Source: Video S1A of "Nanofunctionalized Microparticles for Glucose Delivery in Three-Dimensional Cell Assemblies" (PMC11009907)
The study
The authors coat PLGA microparticles (average diameter 50 µm) with mesoporous silica nanoparticles (MSNs) that can carry glucose, mix them with human mesenchymal stem cells (hMSCs) in 3D cultures, and test how the cells fare.

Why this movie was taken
It is one of three time-lapses comparing hMSCs alone, with PLGA and with MSN-coated PLGA; this one is probably the control without particles. About 5000 cells were seeded per microwell in a hexagonal array of round-bottom polycarbonate microwells (outer diameter about 550 µm) with a non-adhesive coating. Widefield-type fluorescence view of several microwells. Green is labelled "Cell cytoplasm" in the frames; the dye is not named. Any orange or red signal is not explained by a label here. The printed clock runs from 0 h to 48 h over 98 frames (about 30 min per frame, inferred). No scale bar.

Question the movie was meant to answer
How does the arrangement of the cells in each microwell change over time, if at all, and with what timing?

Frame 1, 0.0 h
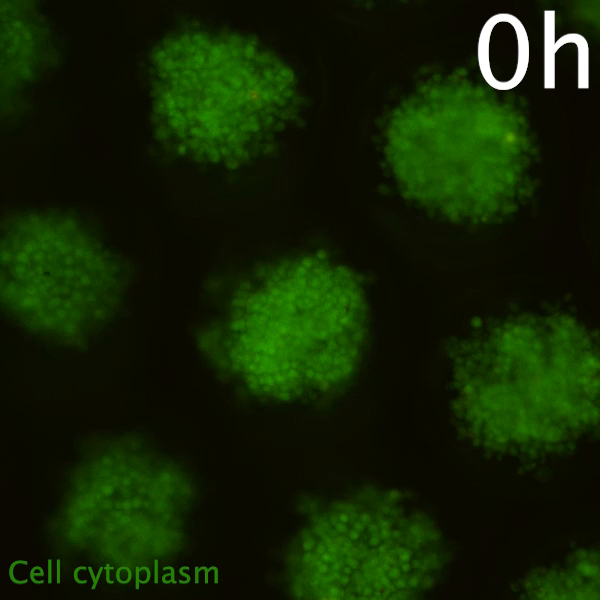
Human mesenchymal stem cells (hMSCs) have just been pooled, about 5000 per microwell, and at this point gravity and the curved well floor hold them together more than adhesion does. Each well contains a broad heap of separately resolvable, rounded cells with a ragged edge and a few stragglers outside it, so the cells have settled but not yet formed a tissue.

hMSCs normally spread and pull on a substrate. Because the coating denies them that grip, they can only attach to one another. In other MSC spheroid cultures, integrins binding matrix make the first loose links, cadherins then strengthen the cell-cell contacts, and compaction depends on the actomyosin cytoskeleton (PMC4663368). The movie tests whether and when that happens here, probably as the baseline for wells with particles.

The cytoplasmic label fills cells throughout every heap, which suggests most are intact, although it cannot by itself report viability. The heaps differ in outline and some are lopsided, as expected from uneven settling. In the study's other two time-lapses, microparticles stand out among the cells as bright-rimmed or filled discs several times wider than a cell. No such disc appears here, so this is very probably the cells-only condition. The rare specks of a second signal are unidentified; they could be dying cells or debris.

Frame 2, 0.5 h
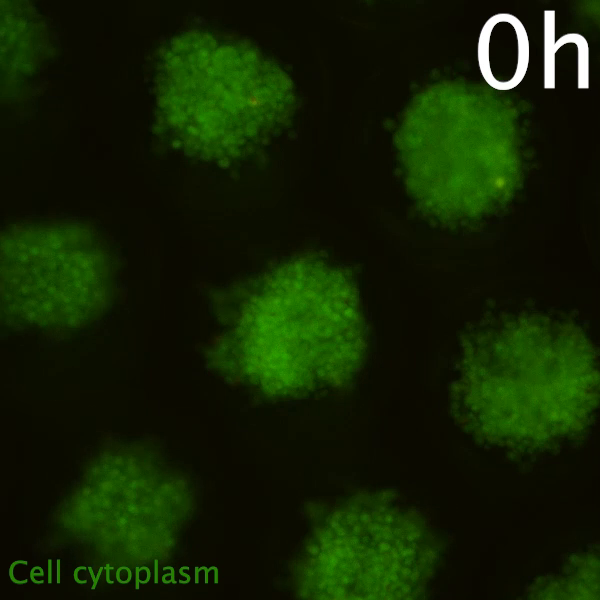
The hMSCs have begun to gather inward within the first half hour, and they do so in every well: each heap loses roughly a tenth of its projected area, the upper-left one included. The upper-right aggregate's core now has a more continuous margin with loose cells still outside it, while the central one keeps ragged lobes of poorly incorporated cells.

So early a change probably combines cells rolling down the curved floor with the first integrin and cadherin contacts; actomyosin pulling may contribute, but these frames cannot separate them. Individual cells are harder to resolve in the upper-right core, which fits closer packing, although a focus shift could add to this.

That same aggregate also turns by about 50°. Its bright spot travels along one flank by roughly a third of the aggregate's diameter, and the pattern of cells away from the spot turns by a similar angle. Its cells therefore already hold one another well enough to move largely as one mass, while the wall gives them little grip. Turning of a slightly oval heap probably accounts for part of its apparent narrowing from the sides.

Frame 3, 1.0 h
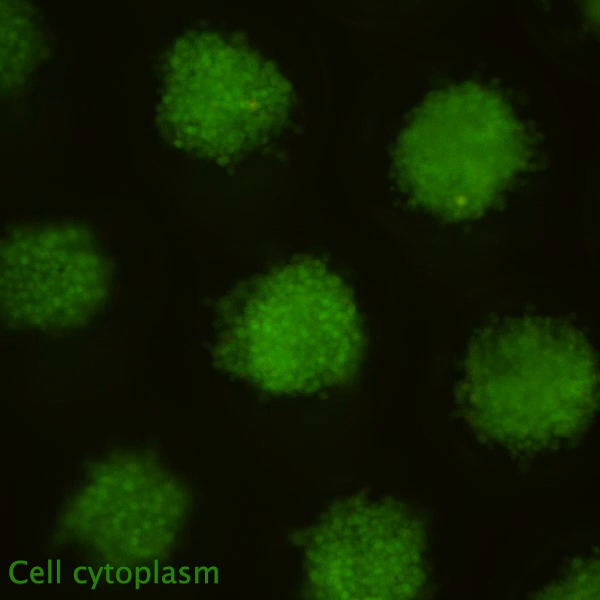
The hMSCs are now pulling in their stragglers in every well, and the heaps are starting to act as connected bodies. The central aggregate draws its two ragged side lobes toward the core, so the notch between them largely fills. All the aggregates lose roughly another 5–9% of their projected area, the upper-left one at much the same pace as its neighbours. New cell-cell contacts probably keep incoming cells from rolling away again, though settling down the curved floor still could account for some of this.

The upper-right aggregate tightens while it keeps turning: its bright spot travels about another 50° around the periphery at a nearly constant distance from the centre, in the same direction as before. The cells around the spot turn with it, so this is rotation of the mass rather than one cell sliding through it. Its cells evidently hold each other better than they hold the non-adhesive wall. Uneven traction, settling or fluid movement could drive the turn. The upper-left and right-hand aggregates hardly turn, so the rotation is not shared by all wells.

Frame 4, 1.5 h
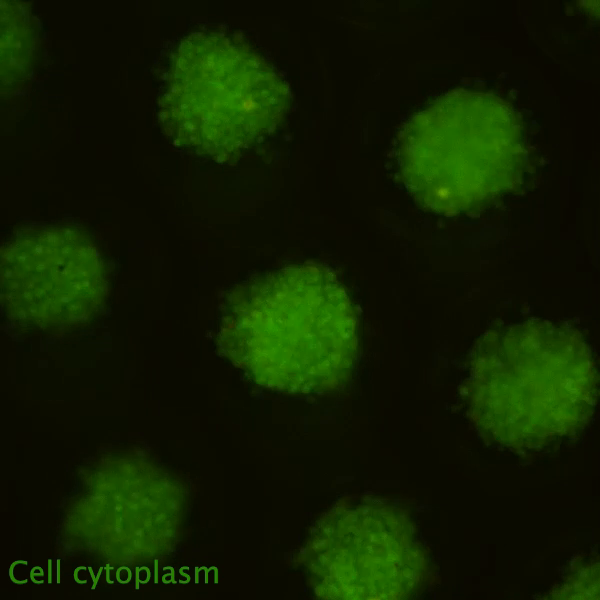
The hMSCs are now tightening against each other in every well, so the process is shifting from gathering stragglers to compacting a connected mass. In the central aggregate, the side lobes merge further into the body and cells that were separately resolvable blend together. The upper-right aggregate loses a little under a tenth of its projected area, leaving some loose cells as a sparse fringe. The other bodies, including the upper-left one, lose roughly 4–9%.

Loss of cell outlines in several wells probably means rounded cells are flattening against neighbours as contacts widen, though focus or light scatter could contribute. Shrinkage of already gathered cores makes rolling downhill a weaker sole explanation and fits cortical actomyosin tension pulling through new adhesions.

The upper-right aggregate's bright spot and the cells around it turn only about 24° around the centre, half as much as in the previous interval, so the rotation has slowed. The spot also moves slightly inward, as expected if the surrounding cells are contracting.

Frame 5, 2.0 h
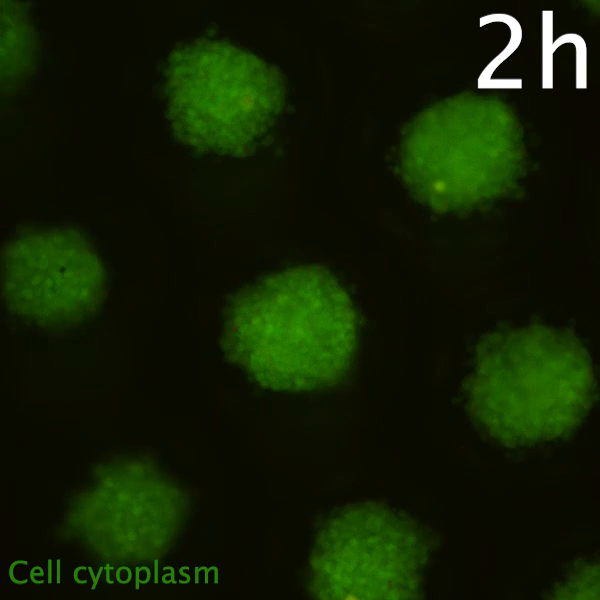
The hMSC aggregates keep contracting together, each losing roughly 5–11% of its projected area in this half hour. The upper-left one narrows by roughly a tenth and its margin becomes rounder. After two hours most bodies are down by about 25–35% from their starting area. The central one has given up least, a little over a fifth, probably because its ragged lobes first had to be drawn in and it holds a broad, lopsided mass. It loses about 6% now, smoothing the flank where a lobe had been. Wells thus differ modestly in pace, but none waits before starting, which suggests that cells everywhere could pull on one another soon after settling.

In the upper-right aggregate the bright spot now moves mainly inward, shortening its distance from the centre by about a tenth while turning less than 10°, and the surrounding cells turn by the same small angle. Rotation has nearly stopped for this interval as contraction continues, which fits a mass being drawn in from its rim. Loose cells still fringe this body and the right-hand one, so incorporation is incomplete and no well has yet formed a smooth-surfaced spheroid.

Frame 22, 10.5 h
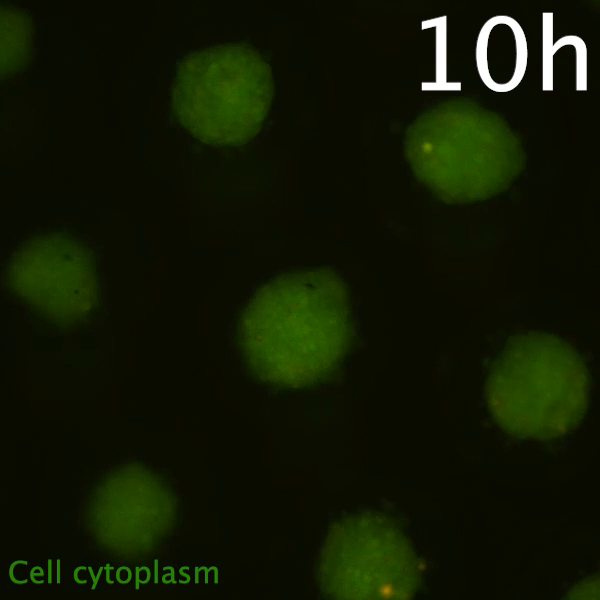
The hMSCs have become cohesive, fairly smooth-edged spheroids. Their projected area is down by roughly a fifth to a third since 2 h, leaving about half of what they began with, and nearly all of that loss came before 6 h. Most fringe cells have been incorporated or lost, although small loose cells still dot several margins. Few cell outlines remain, as expected when widening contacts and cortical actomyosin tension minimise free surface. The upper-right body was almost circular near 4 h but has since looked more oval, while its area crept up slightly. A flattened body turning another face toward the viewer would explain both. The central body carries a small shoulder.

In both, an internal landmark and the outline turn together, back and forth by tens of degrees, which indicates cells locked into one solid body with little grip on the wall. Neighbouring wells turn at different times and in different directions, so movement of the whole plate is an unlikely driver. Local fluid movement or uneven pulling by surface cells remain possible. The near-stop at 2 h was only a lull: the upper-right body turned back by more than 50° in the next half hour.

The cytoplasmic signal dims by about a third in every well, more likely through bleaching or dye loss than death, though it cannot exclude stress. A few unidentified specks of the second signal now sit beside the lower spheroid, possibly shed or dying cells.

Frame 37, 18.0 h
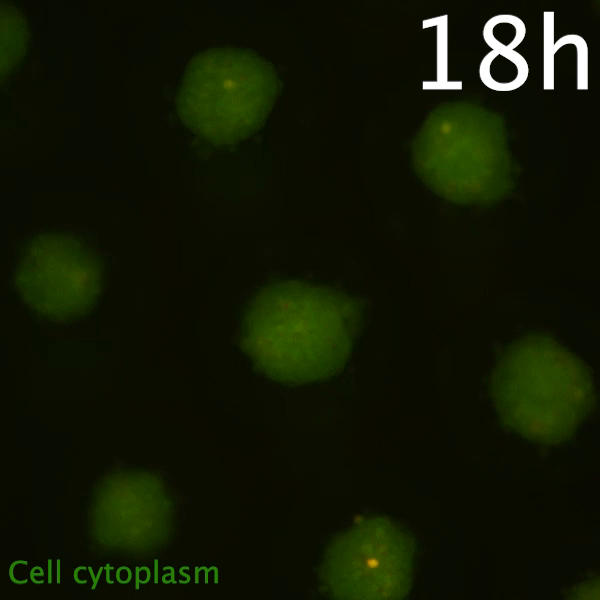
The hMSC spheroids have finished their rapid compaction and now tighten slowly, by about 1% of their projected area per hour. Most lose roughly 5–12% over this interval, while the left-hand one changes least. Tight packing and probably new matrix now resist further cortical contraction.

The upper-right spheroid has not become clearly rounder: one flank flattens beside a shoulder. Uneven contraction could shape it this way, but turning that exposes a different side could also contribute. The central spheroid now carries its lobe as a small point on one side. The lower spheroid's bright spot jumps inward by about a quarter of a diameter between 17.0 and 17.5 h, and a speck on its rim swings roughly a quarter-turn along the edge in the same half hour. The body therefore rolls out of plane as well as turning in plane, which fits continuing weak grip on the wall.

Sparse material still fringes several spheroids. A spot in the upper-left body has grown steadily stronger since about 12 h while hardly moving, so a brightening cell, or one rising into focus, is likelier than one newly rolled into view. The cytoplasmic signal dims by roughly another tenth without visible fragmentation.

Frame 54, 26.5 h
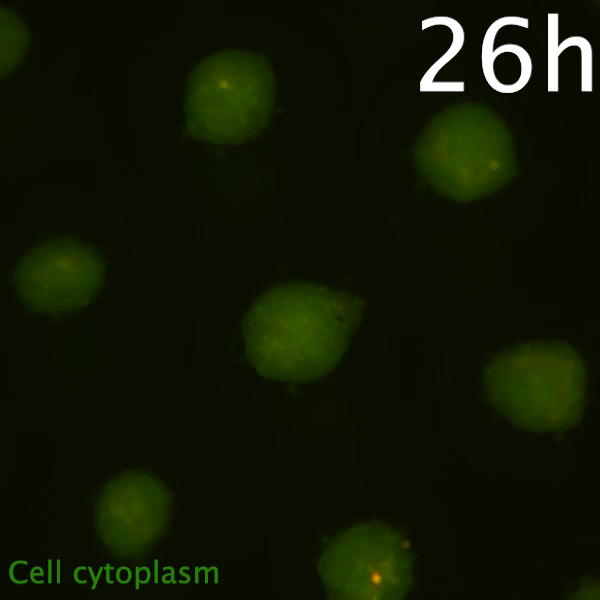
The hMSC spheroids keep tightening slowly, most losing another 5–12% of their projected area, so they have not reached a mechanical plateau. The central body loses least, about 5%, and the right-hand one about a tenth. Cortical tension probably still slightly exceeds the resistance of packed cells and possibly new matrix.

The central spheroid makes the largest move. Between 18 and 19 h it swings its side lobe through roughly 80°, carrying the small dark spots at the lobe's base with it. From about 19 to 22 h the lobe stands out as a pointed tail, and the body then swings most of the way back by 24.5 h. A tail that survives this turning is a real projection rather than loose cells lying beside the body. The dark spots could be gaps where late-joining cells fuse incompletely, or unlabelled dead material.

The upper-right spheroid looks rounder, but its bright spot has travelled to the opposite side and swings back and forth by about 65° with the outline, so a different viewing angle may explain part of this. Such turning shows that the bodies stay cohesive and weakly anchored. The cytoplasmic signal changes little, and no spheroid visibly breaks up.

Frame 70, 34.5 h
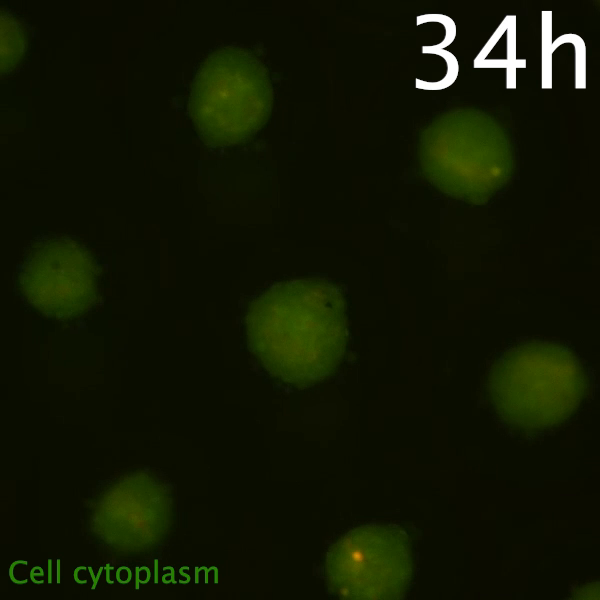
The hMSC spheroids are still remodelling and slowly shrinking, most losing another 4–14% of their projected area, as cells probably exchange neighbours under surface tension to remove remaining irregularities. The central spheroid shows the reshaping best: it shrinks least, but its projecting side lobe has become a broad shoulder by about 31 h. The dark spot that marked the lobe's base stays visible beside the shoulder, so the lobe is probably being absorbed rather than merely turned out of view. This weakens my earlier suggestion that its cells had joined incompletely.

The left spheroid becomes rounder, while the upper-left one becomes slightly more oval. Since the bodies still turn, these opposite changes may partly reflect viewing angle. In the upper-right spheroid, the bright spot and a small surface bump shift together along the rim from 32.5 h, confirming that it moves as a solid body.

The left spheroid brings a small dark spot back into view from about 28.5 h, resembling one present from the start until about 13 h. It then swings this spot through about 115° between 31.5 and 32 h. The spot could be a gap or unlabelled dead material. It is no particle, because the particles in this study's other time-lapses look larger and bright. Cytoplasmic signal holds roughly steady, and no spheroid fragments.

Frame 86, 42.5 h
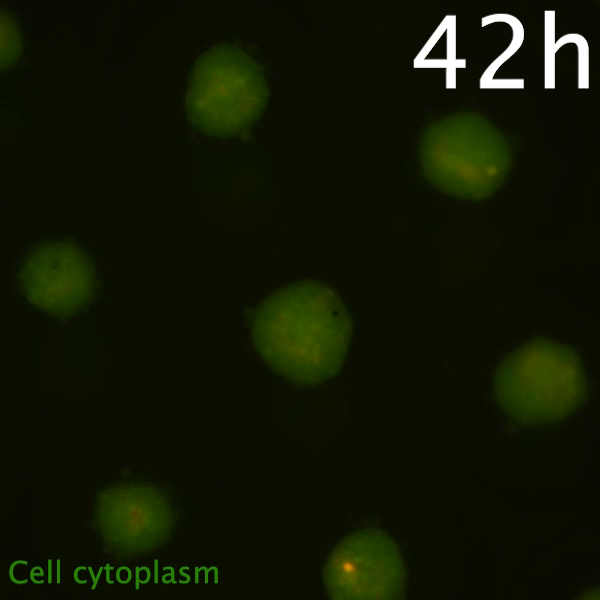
The hMSC spheroids are still smoothing and tightening at about 1% of their projected area per hour, so the system creeps in shape and size rather than stopping. The upper-right spheroid shows this best: its small surface bump has almost disappeared by 40.5 h, while the bright spot keeps nearly the same place beside it. Turning therefore explains little of the loss. Surface tension probably drew the bump's cells into the body, although their detachment cannot be ruled out.

The upper-left spheroid becomes rounder again, and most bodies lose roughly 6–11% of their projected area. The central spheroid keeps its broad shoulder and nearby dark spot, which suggests that packed cells, and possibly new matrix, make rearrangement slow. The bodies also turn much less than before, typically only a few degrees per half hour. They may be settling into a stable seat in the well or gaining slight friction with it.

Cytoplasmic signal changes little and no spheroid fragments, though neither proves viability. The second signal becomes clearer inside the bodies: as mottling in the central one, as a band through the upper-right one, and as a compact spot near the middle of the lower-left one from about 38 h. Its source remains unidentified.

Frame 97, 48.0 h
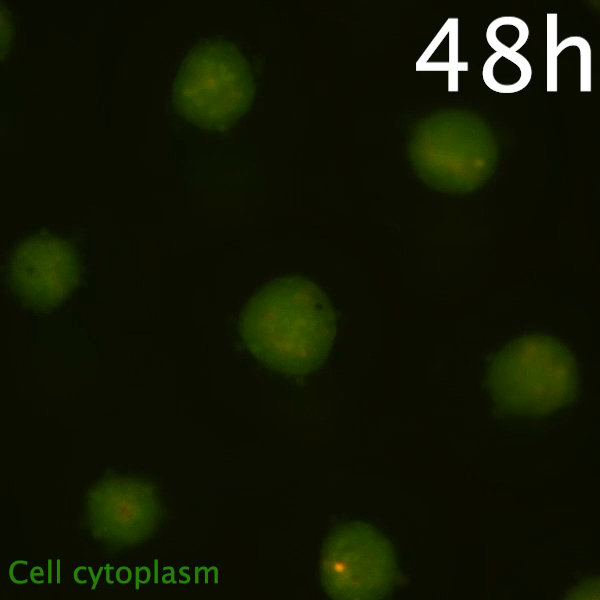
The hMSC spheroids finish the movie as cohesive bodies that are still contracting slightly. Over this interval most lose roughly 2–8% of their projected area, the central one most, and the upper-right one about 5% as it loses its last angular flank. That body's bright spot keeps its place, so surface tension explains this rounding better than turning does. Change after 46 h is at most about 3%, hardly slower than the preceding creep, so the movie ends before a clear endpoint. Packed cells, and possibly matrix, probably now nearly balance cortical tension.

The left spheroid is the only one that still turns appreciably: its dark spot drifts about 50° around the centre by 46 h and about 75° by 48 h, and the surrounding texture turns with it. Its grip on the wall is therefore still weak, while the other bodies stay almost still. The central dark spot stays by its shoulder, and small fringe material persists around several bodies.

Overall, the hMSCs gather and compact mostly within the first 6 h, then tighten and smooth slowly through 48 h. No fusion between wells or fragmentation appears. Persistent cytoplasmic signal does not prove viability, and the second signal remains unidentified.

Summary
The hMSCs, denied a substrate to grip, turned loose heaps into cohesive spheroids by attaching to and pulling on one another. At 0 h each well held separately resolvable cells with a ragged edge. All wells started to contract within the first half hour, losing roughly a tenth of their area in that time. By 2 h they had lost about 20–35%, stragglers were being drawn in and cell outlines blurred. The central aggregate, with its ragged lobes, was the slowest. In other MSC spheroids, integrin-matrix links form first, cadherin contacts follow, and compaction relies on actomyosin (PMC4663368). That sequence probably applies here, but none of these molecules was imaged, and early settling down the curved floor may have helped.

Fast compaction was over by about 6 h, when projected area had fallen by roughly 40–50%, and the edges were fairly smooth by 10.5 h. A creep of about 1% per hour then continued, removing another 30–35% of the remaining area by 48 h. The bodies became rounder overall. The central one grew a pointed tail at 19–22 h, absorbed it to a shoulder by about 31 h, and kept that shoulder. The bodies also turned as units, in one well from the first half hour, and most turned much less after about 35 h. The cytoplasmic signal dimmed mainly before 18 h, which does not establish viability or death.

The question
The movie answers the question clearly for overall arrangement: dispersed heaps become one compact spheroid per well. About half of the total area loss happens by 2–3 h and about 65–75% by 6 h; the rest is slow creep with no clear endpoint by 48 h. Wells differ only modestly in pace.

It answers only partly how individual cells rearrange, because their outlines are lost and turning changes the viewed side. The kymograph crosses the clock rather than a spheroid, so it adds no timing. The other two time-lapses show obvious disc-shaped particles that are absent here, which makes this very probably the cells-only condition. Their spheroids shrink on an overlapping course, to about a third to two-fifths of the starting area at 48 h in all three movies. Particles therefore do not visibly block or delay compaction, although six or so wells per movie cannot exclude small effects.

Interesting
1. Spheroids keep shrinking long after they look smooth, at a nearly steady rate from 10.5 to 48 h. Tighter packing, smaller cells or cell loss could explain this; MSCs in spheroids have been reported at about a quarter of their volume in flat culture (PMC4663368). I am confident of the shrinkage, because it holds when the edge is set relative to each body's own brightness, and unsure of the cause. Light-sheet volumes, nuclear counts and a late myosin inhibitor (blebbistatin) would separate these.

2. The unidentified second signal becomes locally concentrated late: a spot near the middle of the lower-left spheroid roughly doubles in strength by 48 h, and a band appears in the upper-right one. It rises while the cytoplasmic signal is steady, so it is not simply unmasked by fading. Its total over each spheroid does not rise, so crowding of existing material could explain the general increase. Dying or stressed cells, or autofluorescence, remain possible for the local spots. Confidence in any cause is low. Identifying the channel, then staining sections for cleaved caspase-3 and hypoxia, would test this.

3. Spheroids rotate and rock as solid bodies, with an internal spot and the surrounding cell texture turning by the same angle. Neighbouring wells turn at different times and in different directions, which argues against movement of the whole plate. Local fluid movement or pulling by surface cells remain possible. I am confident of the turning and unsure of the driver. Tracking nuclei in 3D, with inert beads in neighbouring wells and actomyosin inhibition, would distinguish these.

